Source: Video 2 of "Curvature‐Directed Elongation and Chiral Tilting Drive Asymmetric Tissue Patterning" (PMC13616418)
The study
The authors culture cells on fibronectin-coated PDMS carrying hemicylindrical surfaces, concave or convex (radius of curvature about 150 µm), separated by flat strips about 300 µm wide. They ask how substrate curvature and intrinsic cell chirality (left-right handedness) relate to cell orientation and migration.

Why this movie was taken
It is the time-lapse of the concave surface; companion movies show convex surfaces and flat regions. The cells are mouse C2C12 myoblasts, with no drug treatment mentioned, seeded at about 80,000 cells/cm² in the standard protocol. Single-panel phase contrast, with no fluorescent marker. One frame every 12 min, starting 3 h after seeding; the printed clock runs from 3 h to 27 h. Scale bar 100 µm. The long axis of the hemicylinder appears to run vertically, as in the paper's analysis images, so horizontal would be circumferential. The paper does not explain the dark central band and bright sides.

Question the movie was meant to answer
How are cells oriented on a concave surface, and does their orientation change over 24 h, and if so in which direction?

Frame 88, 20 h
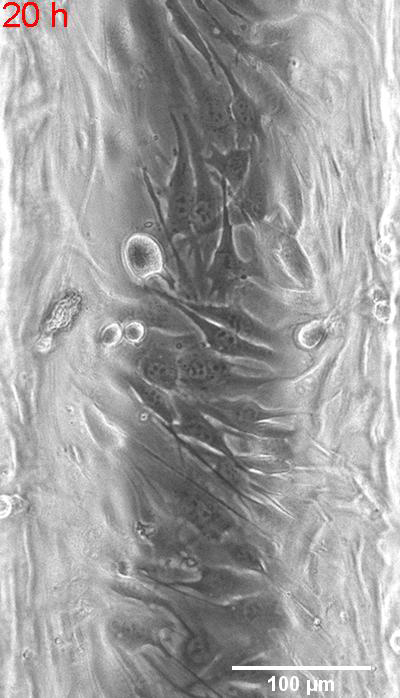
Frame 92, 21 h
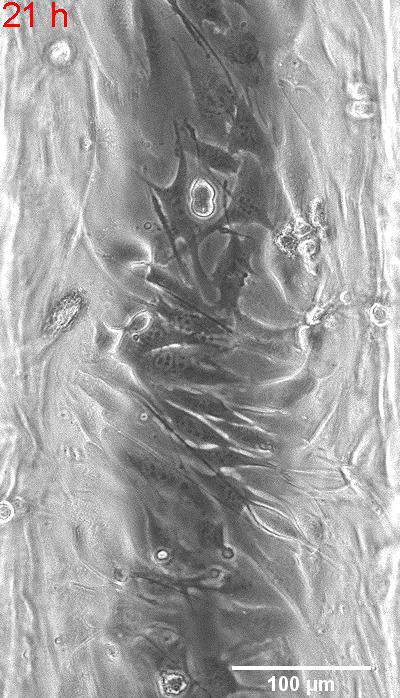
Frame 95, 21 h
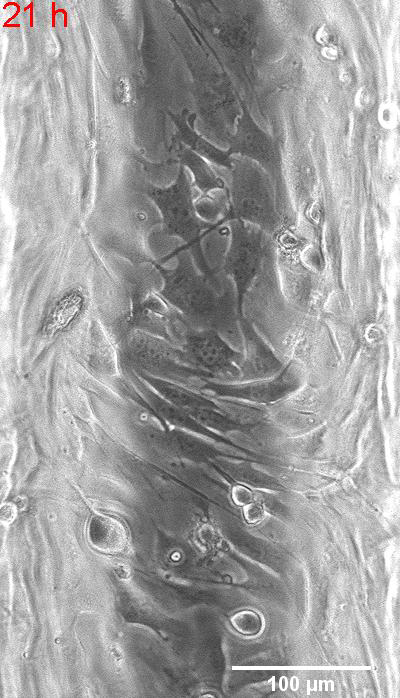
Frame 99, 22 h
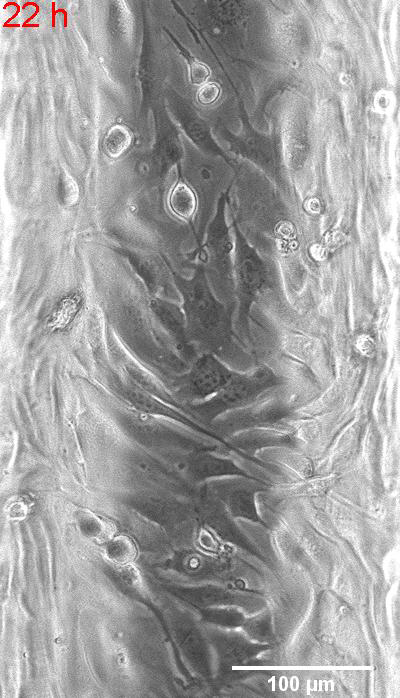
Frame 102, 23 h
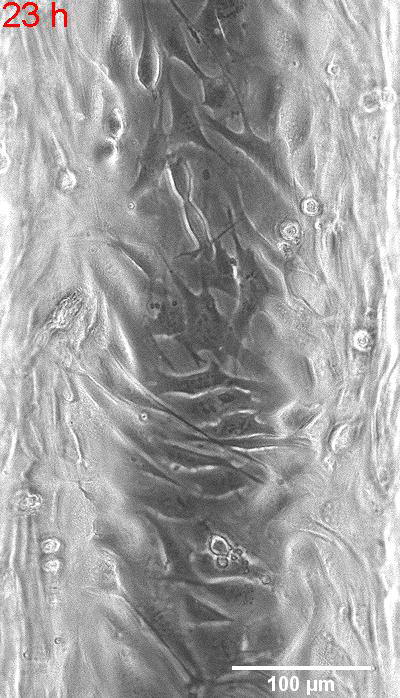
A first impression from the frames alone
The mid-groove circumferential stack looks like the curved head of a comet-like (+1/2) alignment defect that advances down the groove. Seen: from about 20-21 h the cells below the axial upper zone form a bowl. They slope counterclockwise on one side, lie circumferential at the midline and turn up clockwise on the opposite slope, with near-lengthwise cells inside the bowl (frames 94-104 and 108-118). The arc lies lower in later frames, by roughly half to one scale bar by eye, and lengthwise edges break through it at 26-27 h. Established: spindle-cell monolayers behave as nematics, and a U-shaped texture around a parallel core is the signature of a +1/2 defect, which active stresses can propel along its own axis. Inference: the mixed middle may be one moving defect carrying axial order downward, rather than a random unordered region. This would explain why clockwise cells persist on one flank only, and why the upper groove loses its tilt before the lower groove does.

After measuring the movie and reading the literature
Lengthwise cell alignment spreads down the groove
In the one hollow groove filmed, the border between lengthwise and crosswise muscle precursor cells moved down at about 15 micrometres per hour, with a swirl-like alignment flaw near its right end for part of the time, but nothing measured shows that the flaw drives the border.

First, what is missing. There is one concave phase-contrast movie, so repetition cannot be tested, and no depth or drug movies exist to test propulsion, bilayering or chirality. A look for individual cells turning at the border found no clear case, so how the border moves is open.

Bowl and front. The bowl and its descent are real in this one groove. Cells run steeply on the left slope, nearly circumferential mid-groove and steeply on the far right. The midline border moved from y = 200 to 450 px over frames 66-122, about 15 µm/h, with whole-image drift of at most 0.2 px. It was advancing by about 15 h, before the 20-21 h the reader gives.

Defect. The winding test recovers a synthetic +1/2. In the movie a +1/2 at the right edge of the dark band is followed over frames 50-108, and holds for loops up to 80 px in 14 of 14 sampled frames 80-106, though in only 7 of 14 at 130 px. A -1/2 lay 66-114 µm away, and the whole bowl carries zero charge in 15 of 15 frames. The pair is lost at frames 107-113; a +1/2 nearer the midline follows, and whether it is the same one cannot be told.

Cause. The reader's single self-propelled comet is not supported, but not excluded. The border advanced while the defect was static or rising. From frame 84 the defect moved down at 16-17 µm/h, 14 across its axis and 7.5 toward its head, while core tissue moved 2.2 ± 1.1 µm/h. The headward part favours propulsion, yet C2C12 defects normally go tail first.

Turning versus crawling. Few flow tracers in the swept area came from above, 0-28%, but optical flow under-tracks and the angle test is nearly circular. Close-ups show at least one axial cell pushing a broad edge into the stack at frames 113-121, and a stack cell that stayed circumferential. Both processes may contribute.

Literature. The source text reports pooled clockwise tilting on concave surfaces and cites this movie; viewed supplement figures S2, S3, S5-S7 are pooled angles, and the main figures could not be opened. Half-integer defects in C2C12 sheets are established on flat substrates (PMC10019763). What is left as new is a moving axial/circumferential border on a groove with a defect pair at one end, n = 1. A drifting boundary was also visible by eye in the flat-concave movie, so it may not be special to grooves.

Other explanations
1. One self-propelled +1/2 whose head is the stack (the reader), about 15%. For: in frames 84-106 motion has a headward part of 7.5 µm/h; late head (114-118) points down; U-shaped texture. Against: head 17-48° below rightward (23 frames), 14 µm/h of motion is across the axis; core flow near zero; identity lost at 107-113; late velocity 0.3 µm/h down (frames 112-122); C2C12 defects normally move tail first (PMC10019763), so headward motion is the wrong sign.
2. Near-stationary +1/2 as in PMC10019763, head cells converging on the core, about 8%. For: midline flow converges (down up to 7.4, up to -7.6 µm/h) in 5 of 6 time windows; crossing processes. Against: convergence lies from above to tens of µm below the front, not fixed on the defect; the defect moves later; bilayer not tested (no depth data).
3. Axial cells crawling in as the main driver, about 10% on its own, and compatible with the best explanation. For: a check edge, one nucleus about 11 µm/h down over frames 96-110 by eye. Against: tracer origins, which are biased.
4. Shading or focus artefact, about 2%: shading correction leaves the defect, synthetic control recovered; defect sits at the band edge, a residual worry.

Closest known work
PMC10019763 (opened at passages), nearest: C2C12 on flat substrates as a contractile active nematic; 350 +1/2 defects, mostly motile tail first, annihilating with -1/2; stationary ones draw head cells to the core. Same: cell type, ±1/2 pairs, convergence. Left as new: a defect at one end of a moving axial/circumferential border on a concave groove, moving mostly across its axis, n = 1.
PMC8505749 (opened at passages): airway smooth muscle ends circumferential on concave tubes and keeps orientation while migrating. Differs: no later axial turn or front in those passages.
PMC13616418 (source, opened): population clockwise tilting, no spatial front in the text.
PMC5507919, PMC9984480: abstracts only.

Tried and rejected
Drift: negligible. First sigma sweep returned nothing and was redone at half size (12, 14). Window cross-correlation read a known 1,2 px shift as 0.79,1.86 (16); dense flow recovered a 5,3 px uniform shift (20) but under-tracked the nucleus (24). Bowl as one net-charge defect: rejected, 0 in 15 of 15 frames (31). Self-propulsion across movies: +1/2 tracks show mixed sign along head, weakly more headward than tailward, and -1/2 tracks move as fast, so motion does not identify propulsion (19). Turning of individual cells: looked for in close-ups, 0 clear cases (40), so the earlier claim that the border moves by turning is withdrawn. Not run: repeat grooves, depth imaging, contractility or Latrunculin movies (none available).

